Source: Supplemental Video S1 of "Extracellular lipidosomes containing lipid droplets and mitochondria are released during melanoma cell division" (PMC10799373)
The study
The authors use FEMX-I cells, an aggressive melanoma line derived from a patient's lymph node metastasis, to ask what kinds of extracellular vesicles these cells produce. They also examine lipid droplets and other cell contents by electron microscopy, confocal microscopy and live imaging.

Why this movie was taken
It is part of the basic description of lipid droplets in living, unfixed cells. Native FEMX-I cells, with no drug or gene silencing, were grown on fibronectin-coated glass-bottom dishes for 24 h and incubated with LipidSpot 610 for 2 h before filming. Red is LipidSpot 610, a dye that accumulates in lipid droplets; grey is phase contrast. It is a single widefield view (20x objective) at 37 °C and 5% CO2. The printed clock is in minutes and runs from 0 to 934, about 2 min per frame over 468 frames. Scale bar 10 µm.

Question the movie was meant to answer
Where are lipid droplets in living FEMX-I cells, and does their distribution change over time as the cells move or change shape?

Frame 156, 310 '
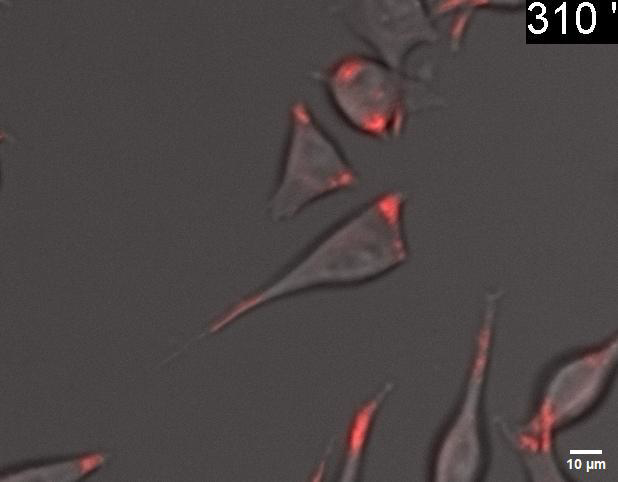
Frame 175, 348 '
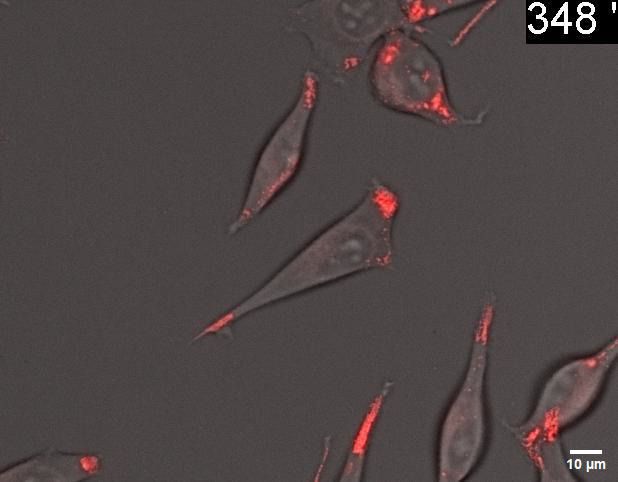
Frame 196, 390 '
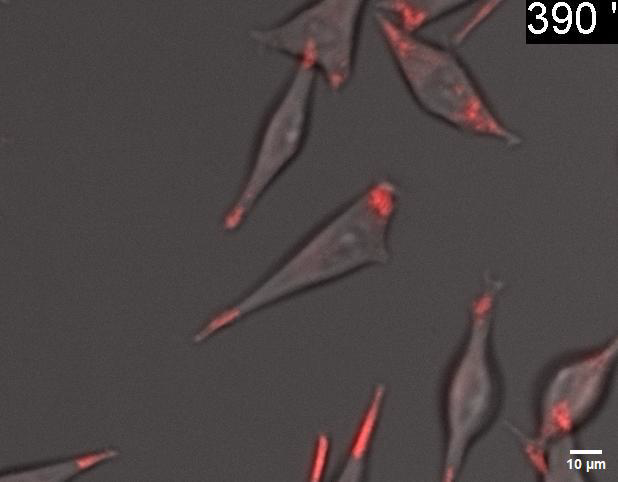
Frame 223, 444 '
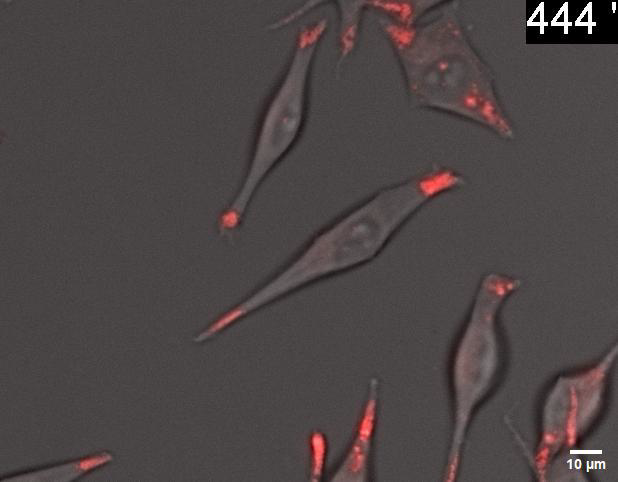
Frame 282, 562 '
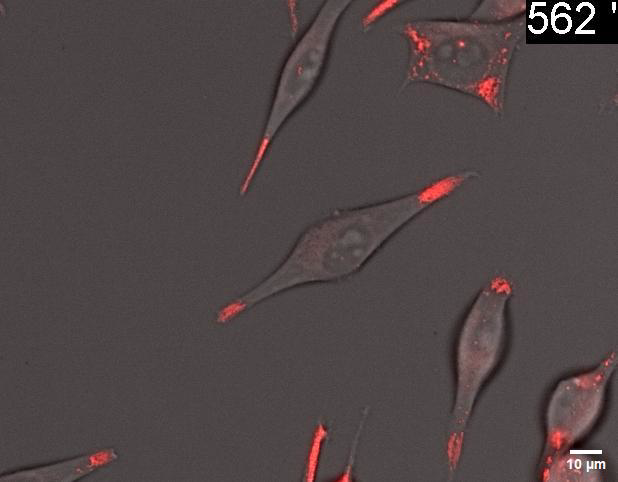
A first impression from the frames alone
A droplet cluster jumps into a new protrusion as one cohesive mass. Seen: a narrow droplet-free protrusion stands ahead of the front cluster at 426'. By 436' the whole cluster has stretched into it and gathered again near its tip, about 11 µm of movement in the last 4 min (notes), and the sparse lower corner has pulled in. From 444' to 610' the cluster keeps a sharp boundary toward the cell body and leaves almost no puncta behind. Established: droplets moved by motors usually travel singly, with pauses and independent reversals. Inference: many droplets moving together suggests either that they are mechanically linked (tethers, ER, intermediate filament cage, crowding) or that cytoplasm was drawn suddenly into the front. A loose population of independently transported droplets fits less well.

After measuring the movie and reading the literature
Fat droplets rush together into a new protrusion
Once, in one crawling melanoma cell, nearly the whole packet of fat droplets at one end stretched out and moved about 12 micrometres into a freshly made protrusion within four minutes, then packed together again, but the filming is too slow to show whether the droplets are stuck together, carried by flow, or moved one by one.

The cause of this movement cannot be tested in the available movies; what follows is one event in one cell.

FEMX-I melanoma cells keep lipid droplets at their ends. In the central spindle cell of Video S1 the packet at the front end relocates abruptly, as the first reader saw. From 426' a narrow protrusion grows ahead of it and is nearly full length by 432', while 88% of the droplet signal is still behind x=418. Then the droplets follow: 60% are past that line at 434' and 94% at 436', a median advance of 11.6 µm in 4 min with total red conserved. Eleven of twelve other matched clusters move under 1 µm in the first of these steps, focus is steady, and phase-bright granules move with the dye. It is real movement.

"One cohesive mass" needs qualifying. At 434' the packet is stretched 1.5-fold and patchy; its front moves 9.1 µm while its rear moves 4.3 µm, then the rear catches up. It deforms like a plug or stream. It repacks to its former span and keeps a sharp back edge in sampled frames to 304. The check for droplets left behind would miss faint ones.

The inference that independently carried droplets fit poorly is not established. About 0.05 µm/s is easy for motors, and two-minute frames at 20x hide runs, pauses and reversals. Droplets entering at different times and piling up at the tip would look similar. Near-synchronous transfer does suggest a common trigger. Passage coincides with a wider neck, but the neck was about as wide at 428', when 2% had passed, and narrows again at 438'; the droplets may themselves widen it. Links remain possible, since vimentin is present at droplet-filled ends in fixed cells, but confinement alone could hold a packet together.

Repeats are weak. A smaller forward shift occurs earlier in the same cell at 236-240', with stragglers. None of the four other movies opened shows a near-total forward jump: in S6 many droplets stay behind, S2 gives none, S8 shows an intact packet moving inward during mitotic retraction, and S10's CD133-deficient cell has no end packet to test.

The paper already reports redistribution and translocation of droplets between ends and leaves the mechanism open; Fig. 2B skips these frames. I read the legend but did not see the images of Fig. S3A, taken from this movie. What is added is the timing of one event. Seven searches found no match in mammalian cells, while plant droplet aggregates are known to move by streaming. Fast imaging with microtubule and inert-particle markers would decide.

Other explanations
1. Independent microtubule transport, synchronised by a new track and piling up at the tip (about 30%). For: the average needed is only about 0.05 µm/s (11.6 µm in 240 s), modest for motors (established knowledge), so many runs and pauses fit within a 2-min frame; front and rear moved at different times; single stragglers in the frame 119-121 and S6 events. Against: 82% of the pool crossed in 4 min with few bright stragglers; in another cultured-cell study only about 15-20% of droplets changed position within a minute even when mobilised (PMC4446796).
2. Physically linked cluster (tethers, ER, intermediate filament cage) (about 20%). For: repacking to the same span, sharp back edge, intact S8 packet, vimentin at droplet-filled ends in fixed cells (Fig. 6A). Against: 1.5-fold stretch and patchiness; confinement in a narrow end can hold a packet without links; separate droplets are visible around the packet in the same cell at frames 121-124; many droplets left behind in S6.
3. Focus, frame gap, drift or overlap artefact (under 5%): spoken against by flat sharpness, steady frame differences, still neighbours, conserved red and the phase image.
Remaining about 5%: something else.

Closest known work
Nearest opened: PMC10799373 (source): same cells, reports translocation of droplets between ends; left as new is only the timing (protrusion first, then 82% transferred in 4 min, with stretch and repacking) of one event. Also opened by keyword: PMC4446796, droplets disperse on detyrosinated microtubules, nocodazole-tested; differs in being dispersal of single droplets. Not opened, abstracts only: PMC12693804, plant lipotubuloids, droplet aggregates enmeshed in microtubules that move by actin-based streaming; same idea of an aggregate moving, other kingdom. PMC8963884, RPE1 polarised trafficking reaches protrusions with a 20-min delay; same order, secretory cargo. PMC3692517 and PMC3764060, Plin1 and AUP1 drive droplet clustering; no jump described in the abstract.

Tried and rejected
Refocusing, drift, frame gap and brightness change as causes. Automated search for cluster steps over 3 µm in the main movie (3,248 steps, median 0.53 µm, 99th percentile 3.1 µm): it recovers the 217-219 event (7.1 and 4.8 µm), but many of its 36 hits are matching errors or merging blobs and not all were inspected, so no event rate is claimed. Inspected hits at 184-185, 277-278 and 289-290 were not forward jumps of this kind. S8's 7.7 µm step is the packet being absorbed into a rounding cell. Movement of the whole cell body rejected: nucleus region hardly moves. Rigid-body movement rejected by the 1.5-fold stretch.

